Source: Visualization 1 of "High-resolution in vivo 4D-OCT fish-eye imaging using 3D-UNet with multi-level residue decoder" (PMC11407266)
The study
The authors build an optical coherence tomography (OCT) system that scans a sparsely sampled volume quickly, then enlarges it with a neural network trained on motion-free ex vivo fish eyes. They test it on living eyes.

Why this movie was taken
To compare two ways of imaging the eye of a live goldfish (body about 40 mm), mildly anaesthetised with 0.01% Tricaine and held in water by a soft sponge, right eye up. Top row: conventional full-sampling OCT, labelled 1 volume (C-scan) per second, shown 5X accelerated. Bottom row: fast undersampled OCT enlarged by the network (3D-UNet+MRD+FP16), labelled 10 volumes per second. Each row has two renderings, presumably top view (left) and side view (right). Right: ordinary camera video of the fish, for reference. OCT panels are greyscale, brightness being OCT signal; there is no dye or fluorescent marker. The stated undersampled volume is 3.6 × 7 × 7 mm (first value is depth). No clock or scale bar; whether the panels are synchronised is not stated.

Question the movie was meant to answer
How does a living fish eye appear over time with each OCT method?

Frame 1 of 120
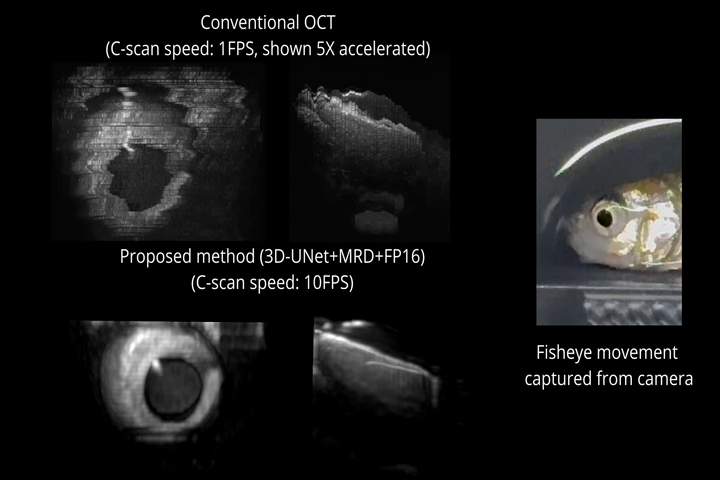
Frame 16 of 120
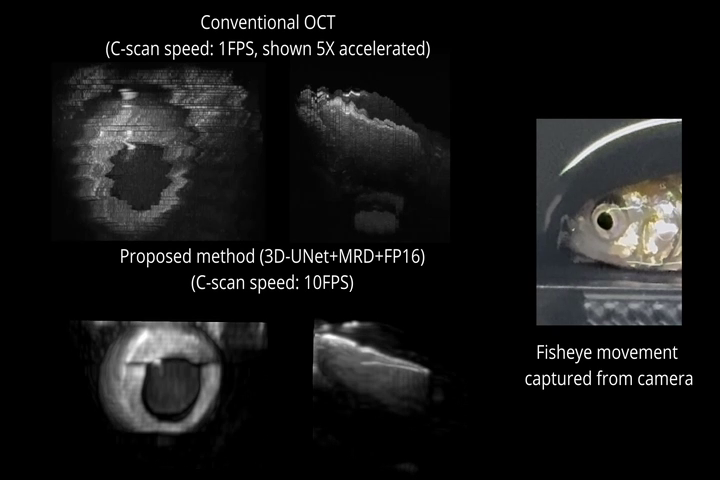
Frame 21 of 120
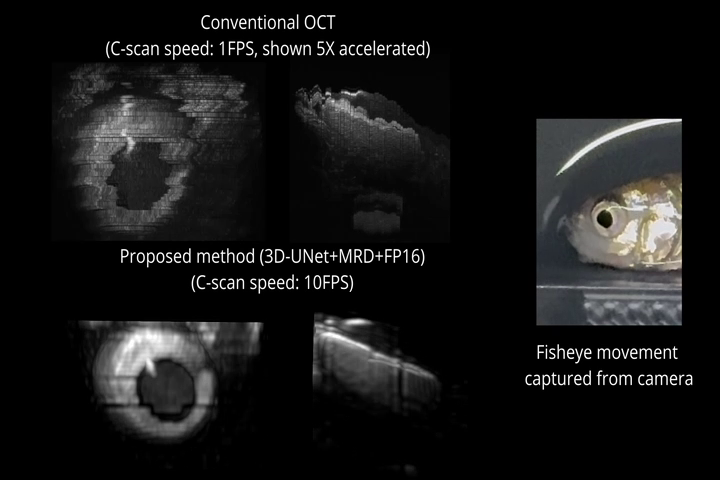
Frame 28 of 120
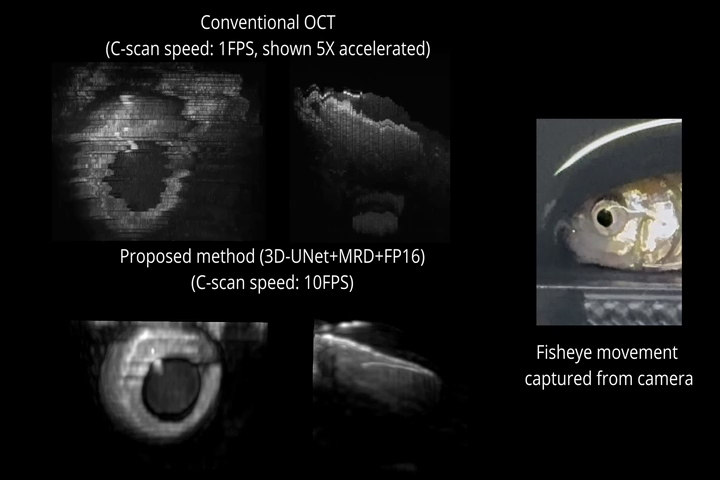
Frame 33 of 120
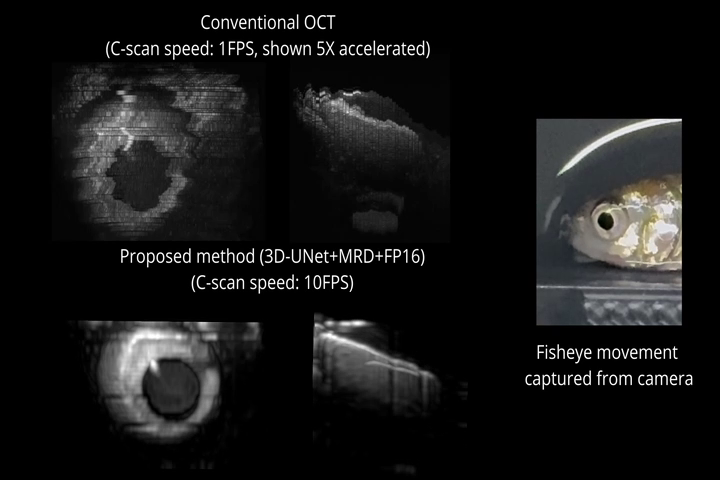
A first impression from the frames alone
The eye shakes about three times per camera breath, and the breathing rhythm is missing from the OCT. The notes measure about 8.3 shifts per nominal second in the fast OCT and about eight swings per nominal one-second slow volume. The camera shows about 2.7 buccal strokes per second on the same nominal scale and a small eye bob with each stroke. Two scan protocols agree on the fast rhythm, yet no comparable component appears in the OCT at the camera's breathing rate. Either the globe has a fast tremor or the mount vibrates, or the camera plays about three times too slowly relative to the OCT and each swing is a breath. The second reading explains the missing breathing component but needs very fast breathing. The choice decides whether the OCT could serve as a respiration or tremor monitor.

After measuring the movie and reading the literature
Eye shake and breathing clocks disagree by three
In one demonstration movie the scanned goldfish eye swings sideways about three times as often as the camera shows the fish breathing, most likely because unsynchronised clips were placed side by side, though neither the clock error nor breathing as the cause of the swings could be tested.

The tests that would settle the cause, a common trigger and a dead fish in the same sponge, cannot be run on this file. What follows separates what is seen from what is inferred.

A breathing goldfish pumps water with mouth and gill covers, and the eye sits beside them. In the single camera clip, mouth, head and eye move together at 2.75 cycles per nominal second (13.6 strokes), and the pupil bobs by about a fifth of its width. The OCT eye swings faster: 8.3 per nominal second in the fast series, where this one rhythm fits 40 of 50 volumes at least weakly and 30 well, and 7.8-9.4 swings per volume in 9 of 10 slow volumes. The side view repeats the fast rhythm in all four segments measured.

The camera's rate is missing from both scans, and controls show it was not overlooked: bobs of camera size, injected into fast and slow volumes, came back nearly whole. Conversely an OCT-size tremor injected into the camera frames was plain, while the real camera eye has almost none.

Three results go against the reader. The agreement between scans rests on rounded labels; Methods times give about 5.8 and 9.2 Hz (arithmetic). The slow panel is ten volumes looped. And the fast OCT holds a second rhythm near 4.35 nominal Hz, found in neither camera nor slow OCT at comparable size.

The inference I prefer, at about even odds, is that each swing is the breathing bob and the clips were not recorded or played on one clock. The camera panel was re-timed and its fish appears upright rather than mounted right eye up. Breathing is known to move teleost eyes. Against this, 6-9 breaths per second far exceeds the rates found for other fish, the OCT swing is only about half the camera's in pupil diameters, the extra rhythm is unexplained, and the camera's true speed could not be recovered. Vibration of sponge or water is a serious rival; motion-free ex vivo eyes count only against scanner faults.

The paper calls the slow-scan distortion random and reports no rates; here it is narrow-band. What is left as new is a mismatch inside one composite demonstration movie, most likely of timing. It shows no separate fish eye tremor, and it cannot calibrate a breathing monitor.

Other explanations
(a) Vibration of mount, sponge or water, about 25%. FOR: 6-9 Hz is a plausible resonance, and the rate is too fast for ordinary breathing. AGAINST: ex vivo eyes are described as motion-free, possibly not in the same sponge and water; slow-volume rate varies from 7.8 to 10.5 per volume. Not testable here.
(b) Eye-muscle tremor or anaesthesia-related oscillation, about 15%. FOR: rate; no breathing rhythm at 2.75 in OCT. AGAINST: absent from the camera eye at under a quarter of OCT size, and breathing must then also be missing from OCT. A different fish state between clips rescues it.
(c) Scanner artefact, about 5%. AGAINST: phase rotates from volume to volume; period about 16 B-scans in slow, 38-41 in fast (inferred).
(d) Network artefact, under 5%. AGAINST: the conventional scan shows swings without the network (Fig. 6c).
(e) Heartbeat, under 5%: too fast on the nominal clock; established knowledge, not tested.

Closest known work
Nearest: PMC10344835 (opened), jewel fish; states that opercular breathing movement can mechanically displace the eye, citing Ballintijn and Jüch 1984 and Jüch 1982 on carp (not opened). Same: breathing moves a teleost eye. Left as new: only the measured OCT swing rates and their mismatch with the camera in this one movie.
PMC9320321 (opened): human retinal axial motion spectra by OCT; differs in species and direction.
PMC6548888 and PMC13032940, opened: breathing rates of other fish.
PMC9232272 (abstract only): corneal OCT motion compensation.
PMC11407266: source paper.

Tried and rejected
Rejected: aliased 1.7 Hz drift in the fast OCT. Rejected: missed 2.75 Hz motion through poor sensitivity (injection controls, fast a check, slow). Rejected: 8.3 Hz tremor hidden by camera resampling. Not resolved: 8.3 versus 11.7 Hz with reverse scanning. Not resolved: native camera rate; cadence models reach at most 0.77. Not resolved: waveform match of camera and OCT, since sign and scan direction are unknown. Not stable: exact 2:1 ratio of the two fast rhythms, 1.85-1.96 by window. A check failed and was redone as a check. The local-template slow tracking suppresses slow motion and was replaced. No ventilation rate for 40 mm goldfish in 0.01% Tricaine was found.

